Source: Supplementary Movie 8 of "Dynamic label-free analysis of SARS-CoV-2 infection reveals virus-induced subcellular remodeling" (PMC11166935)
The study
The authors film living human U2OS cells expressing ACE2 by label-free holotomographic microscopy, which maps refractive index, and use machine learning to outline organelles and follow them during SARS-CoV-2 infection.

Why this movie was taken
It is one of five representative movies of cells infected with the Wuhan strain (label "W"); other movies in the set show uninfected cells and other conditions. Right panel: refractive index in grey, brighter meaning higher index, with no fluorescent label. Left panel: the same field with computed masks: nuclei cyan, nucleoli magenta, mitochondria red, lipid droplets green. Thin pale outlines are probably the cell segmentation (not in the colour key). The masks are software predictions, not stains. Images are maximal projections of a 3D volume, from 2 µm below to 6 µm above focus. One frame every 12 min; the printed clock runs from 00h00 to 32h36. Imaging began about 2-3 h after virus was added, so the clock probably counts from the start of filming. Scale bar 20 µm.

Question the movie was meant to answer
Do the cells and their nuclei, nucleoli, mitochondria and lipid droplets change in number, shape, size or position during infection, and if so when?

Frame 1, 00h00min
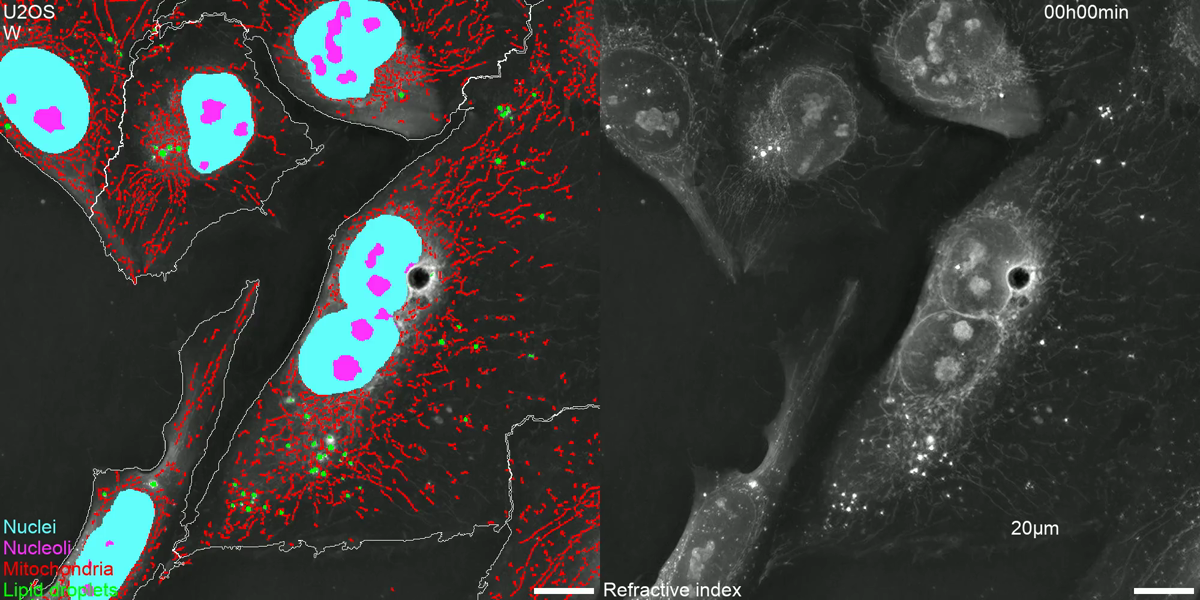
These are human osteosarcoma cells given ACE2, the receptor that SARS-CoV-2 spike binds to enter. From other work, the virus then replicates in the cytoplasm on remodelled ER membranes, drawing on host ribosomes, lipids and energy. The movie asks whether that demand reshapes the nucleus, the nucleoli that build ribosomes, the mitochondria and the lipid droplets that store neutral fat. Refractive index reports mainly local dry mass and lipid, so droplets stand out most strongly and nucleoli exceed the surrounding nucleoplasm.

Two to three hours after virus addition, the cells still look healthy: they are flat, well spread and attached. Smooth-edged nuclei hold a few compact, irregular nucleoli. Thread-like mitochondria radiate from the perinuclear region into the thin periphery and line up along one cell's narrow protrusion, probably following microtubules. Lipid droplets are small and mostly clustered near nuclei.

The large central cell already has two abutting nuclei within one outline. Spike can fuse neighbouring cells, but this is probably too early for enough new spike to reach the surface, so failed cytokinesis is more likely. Beside its nuclei sits a round, low-index compartment about 6 µm across with two smaller ones against it, probably fluid-filled vacuoles. Nothing here shows which cells are infected; this is the baseline.

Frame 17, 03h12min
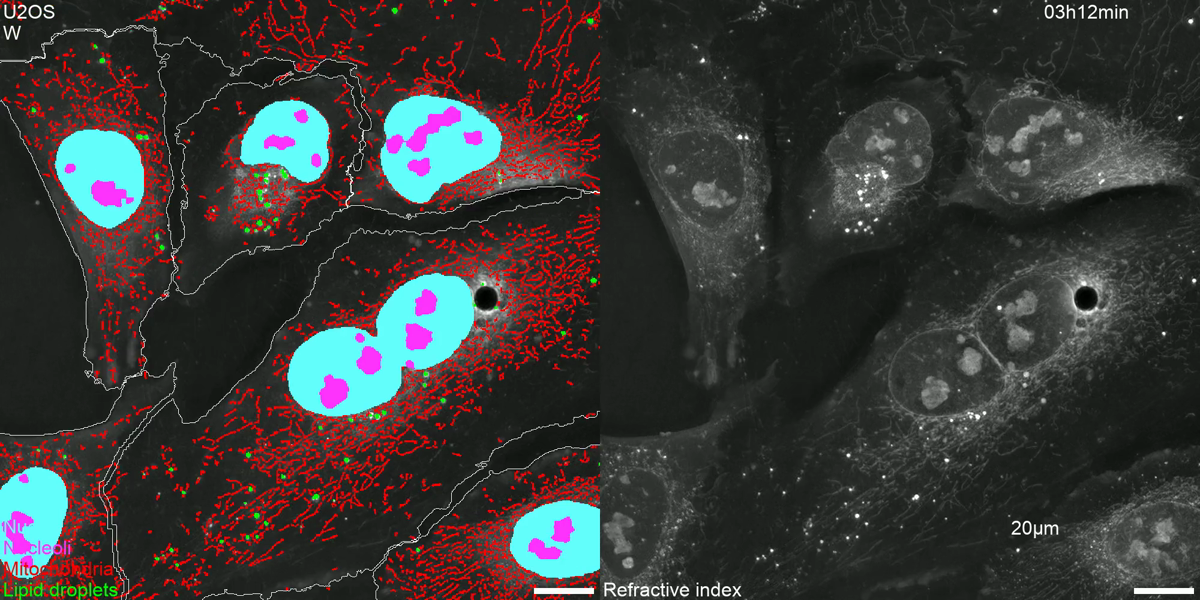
The small upper cell is reorganising its interior. Within the first 36 minutes its nucleus becomes indented on the side facing the droplet cluster, and the dent persists with varying depth. More droplets gather there, and from about two hours its mitochondria draw back from the periphery into a compact juxtanuclear mass. Probably dynein carries them along microtubules toward the centrosome, while crowded organelles or cytoskeletal forces dent the nucleus. In other work, SARS-CoV-2 replication organelles build up beside the nucleus and displace organelles like this, so early infection is possible. Migration and changing cell shape could do the same, and no marker identifies virus.

The neighbouring cells keep extended, thread-like mitochondria and discrete nucleoli, so there is no field-wide response yet. They are still migrating: the lower-left cell loses its long protrusion and broadens. The binucleate cell reorients, its nuclei turning together but staying separate, with the vacuole still alongside. No cells visibly fuse.

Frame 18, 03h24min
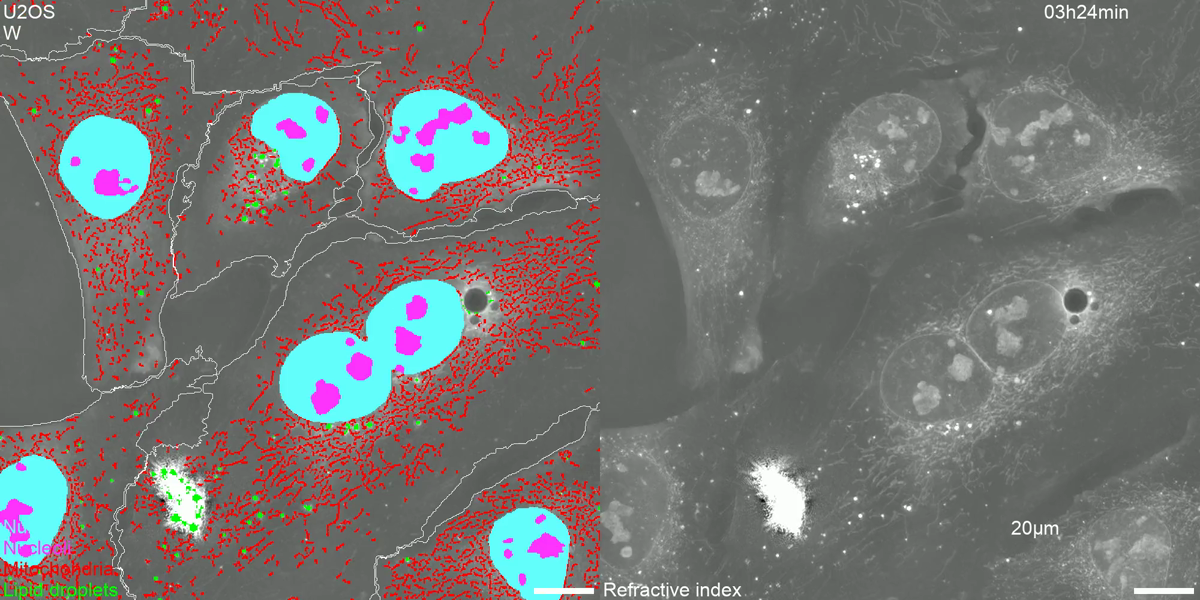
The cells carry on much as before, and the striking newcomer is probably not something they made. A dense, jagged body about 20 µm long appears within one 12-minute step over the thin lower-left part of the binucleate cell. No cell rounds up to produce it, so it is more likely a dead-cell fragment or precipitate that settled from the medium. The droplet calls inside it are therefore suspect, and the field-wide rise in background is probably a scaling effect rather than a gain in cellular dry mass.

Beside the binucleate cell's nuclei, the large vacuole persists with two small low-index compartments against it, as at 03h12. Small satellites have sat here since filming began, changing in number and position from frame to frame, so they are part of this cell's baseline rather than a response that has just started. They are perhaps endosomal or macropinocytic vesicles that could fuse with it, though no fusion is seen. Its nuclei remain separate, with compact nucleoli.

The small upper cell keeps its dented nucleus and adjacent droplet cluster. Its mitochondria look less tightly gathered, which suggests the earlier compaction may be reversible, but one frame with altered contrast cannot settle that.

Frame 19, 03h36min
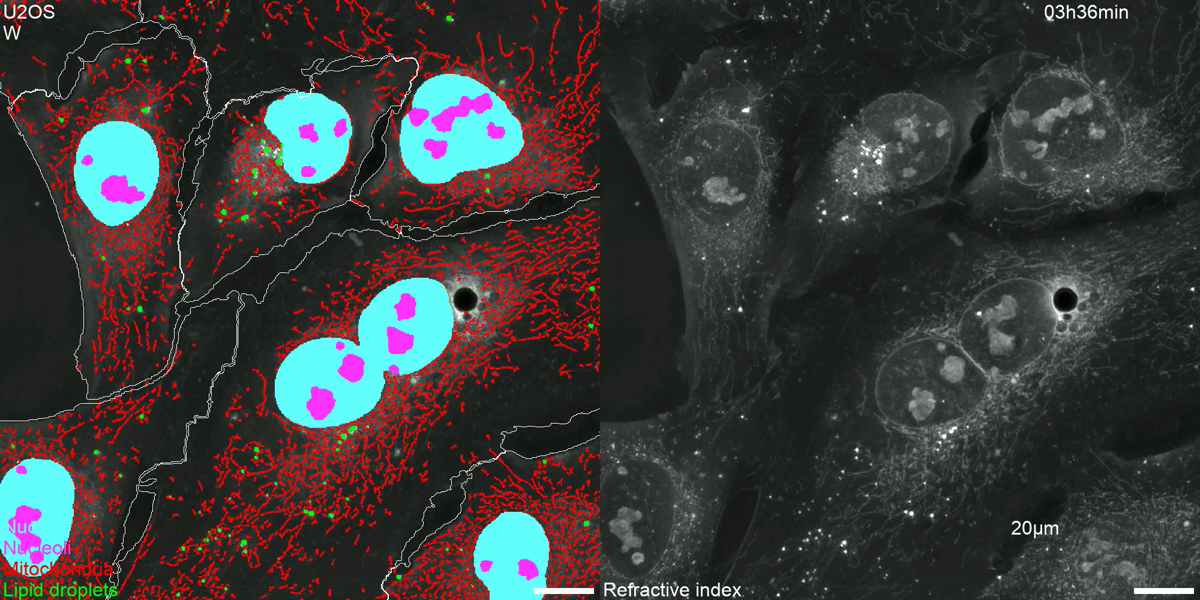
The cells hold steady while the dense body disappears as abruptly as it arrived, gone within 12 minutes. The binucleate cell is intact beneath where it sat, with no visible hole or retraction. That supports loose material drifting through the medium rather than anything the cell made. The background drops back with it, so the longer, more continuous mitochondrial masks probably reflect recovered contrast, not mitochondrial fusion.

In the binucleate cell, about five small, faint low-index compartments now cluster around the persistent large vacuole, which is about the same size. That is more than the two seen at 03h12 under similar contrast, but their number has risen and fallen since filming began, so ongoing endocytic traffic fits better than a new response. Nothing is seen merging with the vacuole, and the nuclei and nucleoli are unchanged.

The small upper cell still has droplets and mitochondria concentrated beside its dented nucleus, so the earlier impression of loosening was probably a contrast effect. There is still no field-wide change attributable to infection.

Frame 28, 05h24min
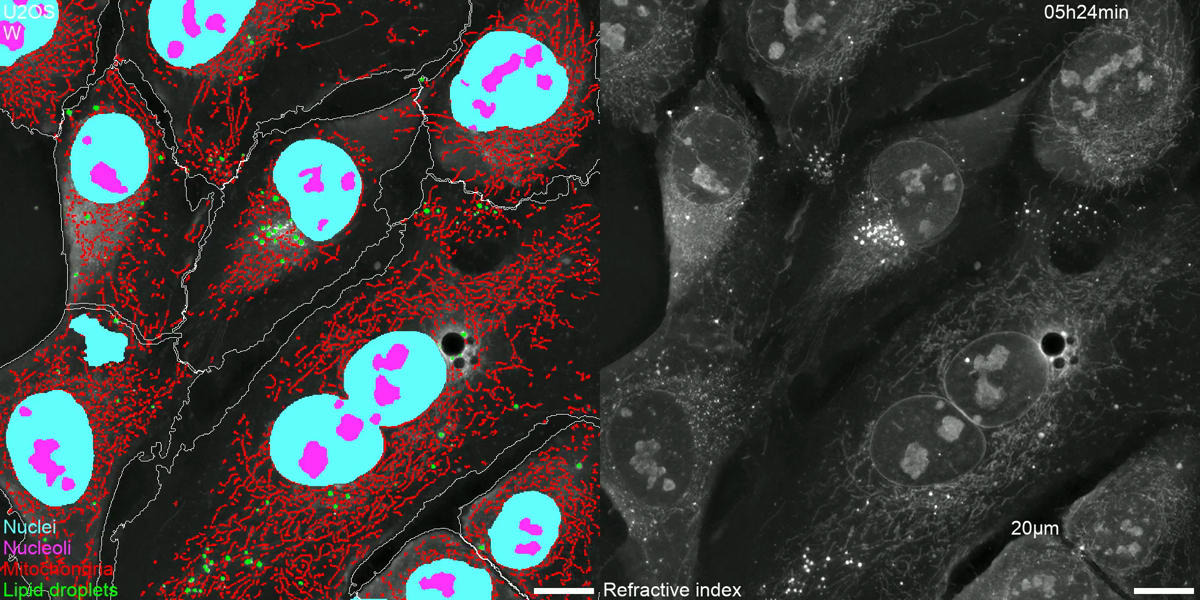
The lower-right cell completes mitosis. By 04h00 it has pulled in and thickened, sharply raising its projected index. At 04h12 it is round, held by thin retraction fibres, with a central bright band that is probably the metaphase plate. By 04h24 a narrow bridge joins two daughters, as an actomyosin ring would pinch them. They are flattening by 04h48 and now lie spread side by side, each with a nucleus and nucleoli, so ribosomal gene transcription has probably resumed. Such prompt division shows a working cell cycle but does not rule out infection.

The small upper cell keeps its dented nucleus and droplet cluster, yet its mitochondria extend again in parallel threads as it spreads. That favours reversible shape change over progressive infection damage. The binucleate cell's satellite vacuoles are now larger and clearer, probably swelling or fusing endosomes. The extra nuclear mask in the lower-left cell matches no nucleus, so it is not evidence of fusion.

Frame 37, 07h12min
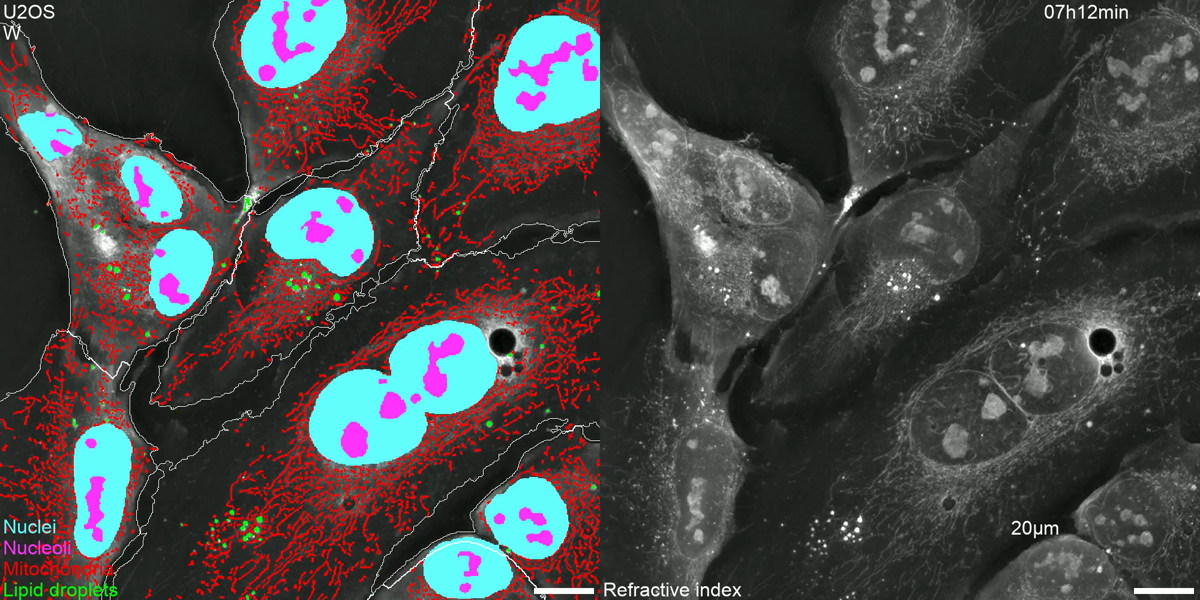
A second cell divides, and its daughters resettle against the left-hand neighbour. The cell beyond the upper-left edge of the group is thickening by 05h36. By 06h00 two dense, rounded daughters are joined at a narrow waist, and they stay rounded through 06h24. One flattens by 06h36 and the other by 06h48, probably as adhesions and cortical actin are rebuilt. By 07h12 both have small nuclei with nucleolar material, consistent with nucleolar reassembly.

The three nuclei now inside one outline do not demonstrate a syncytium: two come from this division, and cell borders were visible at 06h48. Overlapping cells merged by the segmentation are more likely.

The lower-left cell and its nucleus have become narrow and elongated, perhaps because the cell is under tension or has less room to spread. The small upper cell's droplets are looser, but its dented nucleus persists. The binucleate cell keeps two separate nuclei and extended mitochondria. Nothing yet points to a shared infection response.

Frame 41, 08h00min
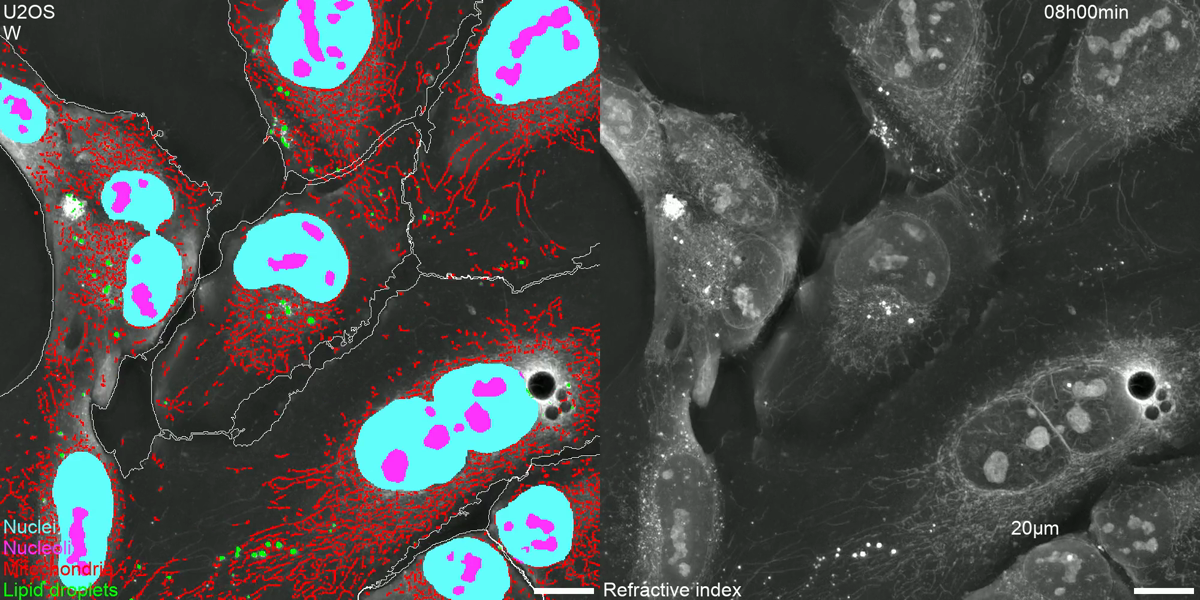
The cells are mainly moving past one another and reorganising their cytoplasm as they go. The cell above the small dented-nucleus cell gives up its thin contact with the left-hand group: its dense, droplet-rich tip persists through 07h48, then is gone by 08h00, when droplets lie along that cell's trailing margin. Actomyosin contraction and adhesion release probably drew the tail in, droplets included.

The binucleate cell's nuclei and vacuole cluster shift together away from its peripheral droplets, which become strung into a row. Its mitochondria leave much of the thin periphery and concentrate around the nuclei. The small cell's mitochondria also withdraw into a compact juxtanuclear fan, reversing their earlier extension. Two cells gathering mitochondria could hint at infection, but migration explains both equally well.

In the left-hand group, a granular high-index patch becomes more compact and brighter, perhaps clustered droplets or engulfed debris. The two nuclei bridged by the mask remain distinct in refractive index, so this is not nuclear fusion.

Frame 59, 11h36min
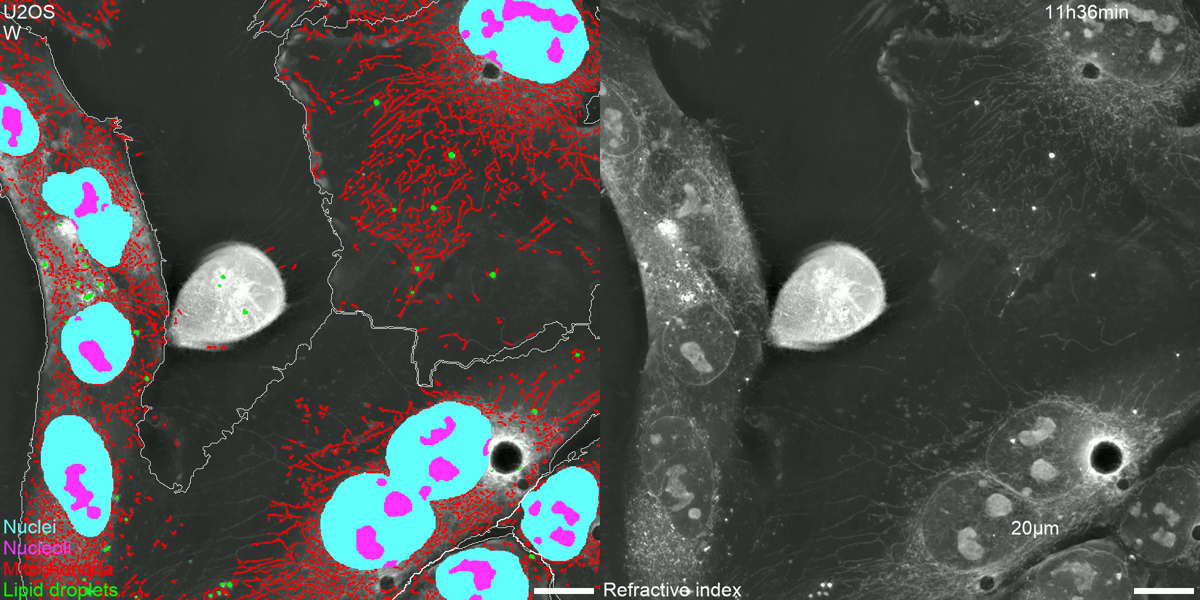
The small dented-nucleus cell rounds up, probably to enter mitosis. At 11h00 it is still spread, with its nucleus indented beside the droplets; by 11h36 it is a dense, smooth teardrop tethered to the left-hand group, with fine fibres around it. Adhesion loss and cortical contraction would do this. Without blebs or fragments, division is likelier than death, but no metaphase plate is clear, so the outcome must decide. If it divides, its earlier dent and mitochondrial gathering look less like progressive infection damage.

Low-index vacuoles come and go at several sites. In the binucleate cell, one at the far end of the nuclei, first seen at about 06h00-07h12, is back at 09h12, gone by 09h48 and back by 11h00. By 09h48 two upper cells each show one beside the nucleus. Beside the binucleate cell's large vacuole, satellites dwindle from three to one, perhaps by fusion. Endosomal swelling is plausible, with infection or culture stress as possible causes.

The upper-right cell spreads over space its neighbour vacated, its mitochondria extending in long threads. In the left-hand group, borders reappear from 09h12, showing that these cells were then overlapping rather than fused. The dark seam between two of them is still clear at 11h12 but becomes hard to trace by 11h36.

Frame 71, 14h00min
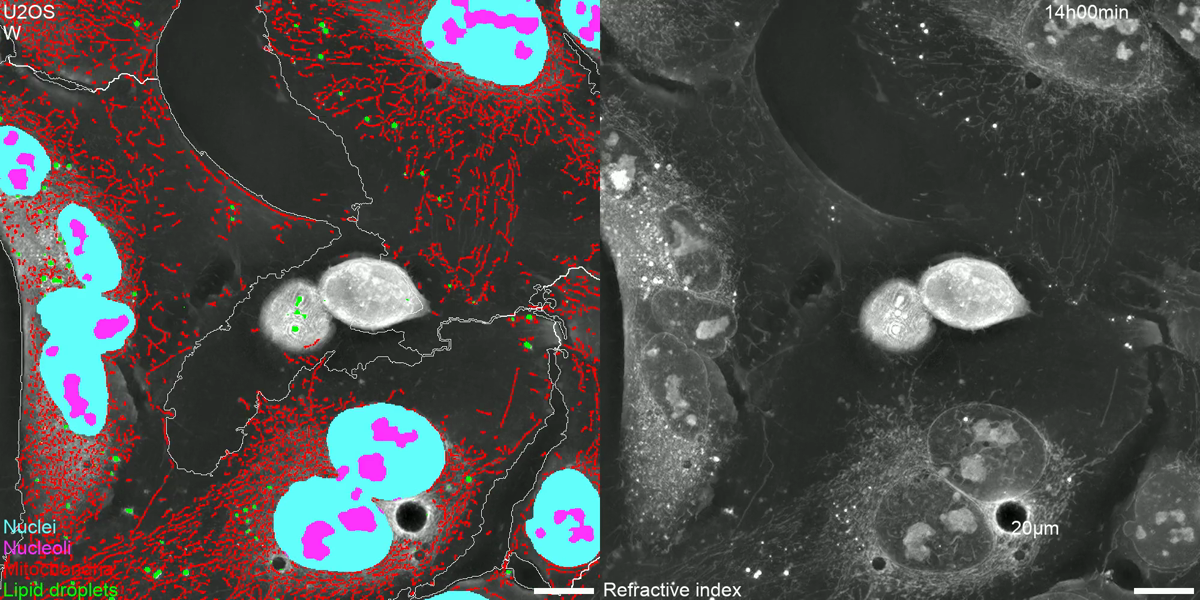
The small dented-nucleus cell divides after an unusually long rounded phase. Its chromosomes appear as separate dense rods by 11h48, form a rosette at 12h12 and a band resembling a metaphase plate at 12h24. Over the next hour the band turns and loosens, so either the spindle rotates or alignment is lost. By 13h48 two rounded bodies of unequal size touch, each with a dense patch that is probably chromosomes, and the smaller holds most of the visible droplets. Roughly two hours of rounding, against under half an hour in the lower-right cell, suggests that the spindle checkpoint delayed anaphase. Infection, stress or ordinary variability could explain that.

Two cells of the left-hand group probably fuse. The dark seam between them is gone by 12h12, and droplets and fine mitochondria then surround both nuclei without a break. By 13h36 the two nuclei press together, still distinct under the bridged mask. Spike–ACE2 contact could drive this, though close overlap would look similar. The lower-left cell stays apart behind a cleft seen from 12h48.

The group spreads toward the upper-right cell, leaving a smooth concave margin probably under actomyosin tension. The binucleate cell packs shorter mitochondrial segments around its nuclei, perhaps by fission as well as retraction.

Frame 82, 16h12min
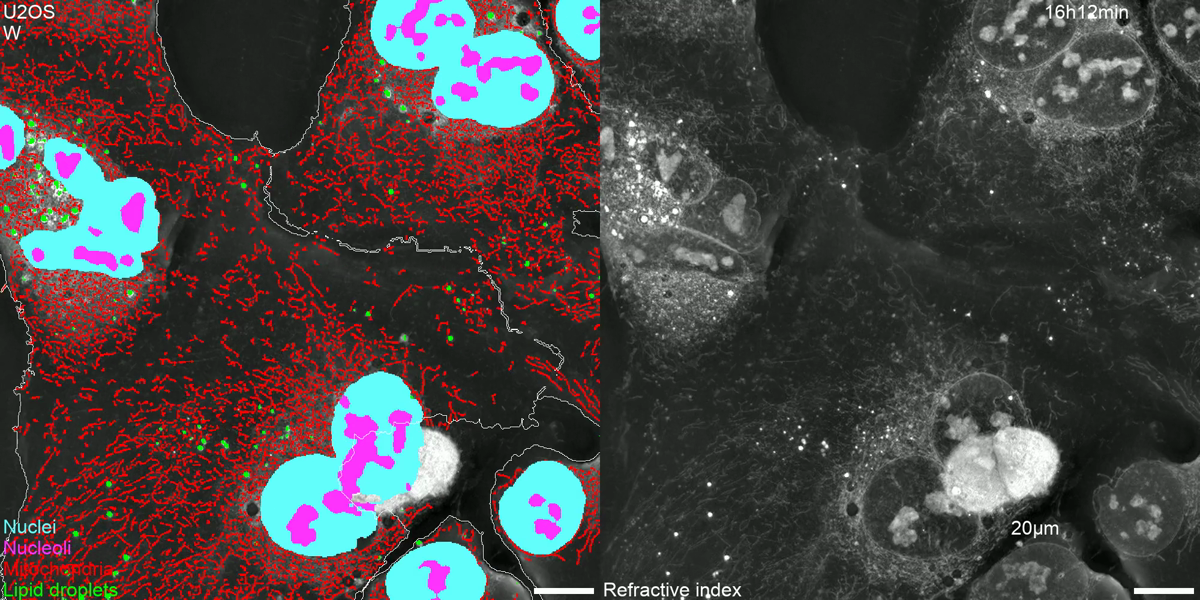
The two daughters of the slow division fail to respread and drift onto the binucleate cell. They stay dense and rounded; one looks irregular at 15h00–15h24, but by 15h48 both are compact, with a sharp boundary between them. Earlier daughters flattened in under an hour, whereas these stay round for more than two. Delayed adhesion is likely, since they sit on another cell rather than bare substrate; death after prolonged mitosis is possible, but no clear fragmentation supports it. The pair overlies a nucleus, so nucleolar calls there are unreliable; engulfment is not shown.

The binucleate cell's large vacuole shrinks from about 8 µm at 14h12 to 6 µm by 14h48, before the daughters cover that site, perhaps by exocytosis or losing fluid. This cell's mitochondria spread outward in long threads as the left-hand group pulls back, so their earlier packing was reversible.

In the left-hand group, the two probably fused nuclei stay side by side within droplet-rich cytoplasm, where droplets keep increasing. A dark seam at 14h48–15h48 still separates them from the lower-left cell, which therefore remains a separate cell. In the upper-right group, a second large nucleus now presses against the first.

